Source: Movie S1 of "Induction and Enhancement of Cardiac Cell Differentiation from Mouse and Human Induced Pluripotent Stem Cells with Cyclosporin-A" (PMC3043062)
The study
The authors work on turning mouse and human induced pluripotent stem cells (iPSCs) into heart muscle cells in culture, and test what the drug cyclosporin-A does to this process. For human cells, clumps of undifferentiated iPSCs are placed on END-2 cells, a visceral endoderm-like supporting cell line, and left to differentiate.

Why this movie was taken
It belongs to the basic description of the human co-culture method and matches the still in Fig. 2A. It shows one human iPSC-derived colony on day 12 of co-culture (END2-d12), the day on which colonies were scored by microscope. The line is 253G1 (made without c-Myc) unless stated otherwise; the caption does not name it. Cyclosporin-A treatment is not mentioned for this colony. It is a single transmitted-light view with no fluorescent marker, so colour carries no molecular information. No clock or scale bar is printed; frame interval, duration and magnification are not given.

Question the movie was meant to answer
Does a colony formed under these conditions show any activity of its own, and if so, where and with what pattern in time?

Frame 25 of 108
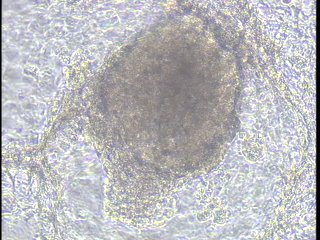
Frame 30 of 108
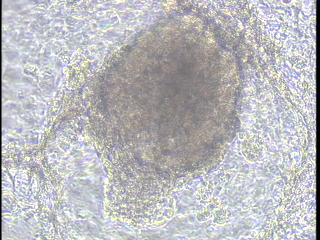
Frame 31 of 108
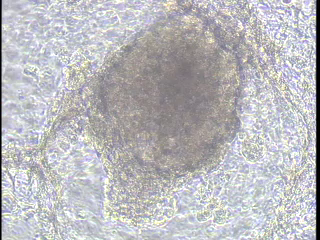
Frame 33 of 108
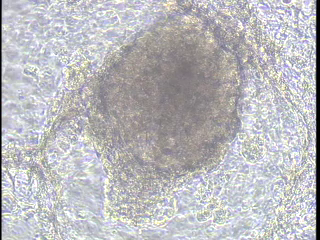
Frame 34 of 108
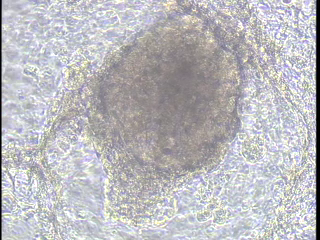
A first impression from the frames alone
Contraction duration differs within one colony: the far side lets go well before the flank, in both beats. Seen: the far margin has returned by more than half near frames 28-30 and again by about frame 86, while the flank, lobe and upper core keep most of their displacement. The lower core also eases early. The far margin leads the flank by only one or two frames at onset but by about five at release, so an earlier start alone does not explain the earlier release. Known: spontaneously differentiated cultures contain heart muscle cells with different action potential durations and calcium handling. Inference: far-side muscle may have a shorter active state, which would make the colony a patchwork of regions with different durations driven by one trigger. Weaker far-side muscle overpowered by stretched neighbours as force declines would look much the same.

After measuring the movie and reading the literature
Beating heart colony relaxes in patches, not together
In one beating clump of human stem-cell-derived heart muscle the far edge moved back early in both recorded beats, but only its upper part had clearly relaxed: about half of that edge was squeezed more tightly while it moved, so movement alone gave the wrong order of relaxation there.

What could not be tested comes first: one colony, two beats, no voltage, calcium, force or pacing. The cause of any timing difference is therefore inferred.

The colony contracts twice, 56 frames apart. Regions start almost together but do not come back together. By displacement, the right (far) margin is half-way back at frames 30.3 and 86.3 and the lower core at 31.2 and 87.2, against about 33.5-34 and 90-91 for flank, lobe and upper core. The first reader's observation is real in both beats, with a release lead of about 3.7 frames and almost no onset lead over the flank. The file's keyframes fall at different phases of the two beats, so compression does not explain it.

The interpretation holds only in part, because displacement is not contraction: tissue can be moved by its neighbours. The right margin passes its resting position, outward by up to half a pixel at f33 and f89, while the layer beyond it is still pulled inward. During this 'return' the stretch of margin between x210 and 240 shortens further, from about -1.1 to -2.6%, in 7 of 8 rows in each beat, while the centre goes from -3% to about zero. A synthetic movie with one shared time course showed no such reversal. Around the whole far margin, 5-6 of 11 windows shrink further during the early return and 3-5 relax. The relaxing ones are mainly the upper edge, where shortening really ends 3-4 frames before the flank. The lower core's area strain is not early.

So uneven relaxation stands, but the map changes: early in the centre and upper right, late in the flank and the middle of the far margin. The simplest account is that central and upper tissue yields while the rest still pulls, and the middle margin is carried outward and squeezed. Whether that squeeze is active is open: four of these windows were stretched at peak, as weak, passive or late-active tissue would be. Troponin lies mainly in the rim of another colony (Fig. 2B), consistent with a weak core. Rolling of a thick colony is not excluded.

Uneven release repeats in Movie S2; the late margin squeeze does not, and calcium in S3 shows no short-duration centre. The paper does not analyse this. Early central relaxation with possible passive stretch is known in iPSC sheets, regional action potential duration in clusters, and late shortening beside unlike neighbours in hearts. What is left is one new case of a known kind, useful as a caution: displacement timing can mislead about which muscle relaxed first.

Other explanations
1. Shorter active state in far-side muscle (first reader). For: the upper-right edge loses area strain from -3.5% to -0.6% by f31-32 and f87-88 while the flank keeps most; neighbouring action-potential-duration regions are known in stem-cell clusters. Against: 5-6 of 11 margin windows shrink further at that time. About 0.4 for the upper-right patch, 0.15 for the whole far side.
2. Weaker far-side muscle overpowered by neighbours (first reader). For: windows at y108-144 are stretched at peak, as weak tissue would be. Against: during the early return they are compressed, not stretched. About 0.2 in this form.
3. Rolling or out-of-plane motion of a thick colony. For: overshoot partly downward in the image; local sharpness changes up to about 15% at the margin and more in the centre; timing in 3-D clusters depends on focal depth. Against: the layer outside also switches from +1.3 to -1.4% at the same time. About 0.25; not excluded.
4. Codec or tracking artefact. For: keyframe jumps, skipped blocks. Against: same phase at different keyframe positions, two trackers, several scales, synthetic negative. Under 0.05.
5. Activation order. Against: onset spread mostly under a frame; onset against release Spearman 0.28/0.10. About 0.05.

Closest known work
PMC7511828 (nearest; passages read): human iPSC heart-cell sheets; relaxation motion was strongest near the centre and spread to the edge, and the authors suggest the central region may be passively stretched. Same: early central release, possible passive stretch, motion vectors. Left as new: in an undissociated colony, part of the margin shortens further while its displacement reverses; the passages read do not report that.
PMC4700458 (passages read): side-by-side regions of action potential duration in human embryonic stem cell clusters. Same patchwork idea; electrical, not mechanical.
PMC8393947 (passages read): review of early lengthening and post-systolic shortening in hearts; imbalance between neighbouring segments can cause it, active or passive unsettled. Same mechanics; whole heart.
PMC10643565 (passages read): contraction timing in iPSC clusters depends on depth; supports rival 3.

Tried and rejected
Codec keyframes. Tracking bias: template matching against flow, synthetic single-time-course warp, three flow scales by two window sizes. Low amplitude: correlates weakly with duration (0.26/0.24), though amplitude is low at the upper edge and right margin. Activation order.
Results against my reading: top row of 8 and 3-5 of 11 margin windows relax instead of tightening, and four tightening windows were stretched at peak; S2 search for late margin shortening was essentially negative; S3 calcium shows no short-duration centre (5-95% 6.7-8.6 frames in its first transient, repeat Spearman 0.44-0.59, different colony, colour scale inverted to numbers); sharpness changes leave out-of-plane motion open; margin and core segments sat 0.2-0.35% above zero before beat 1 (a check plot). My first draft said 'most of the margin'; the count does not support that. 
Searches for late shortening in stem-cell heart tissue found no direct match.

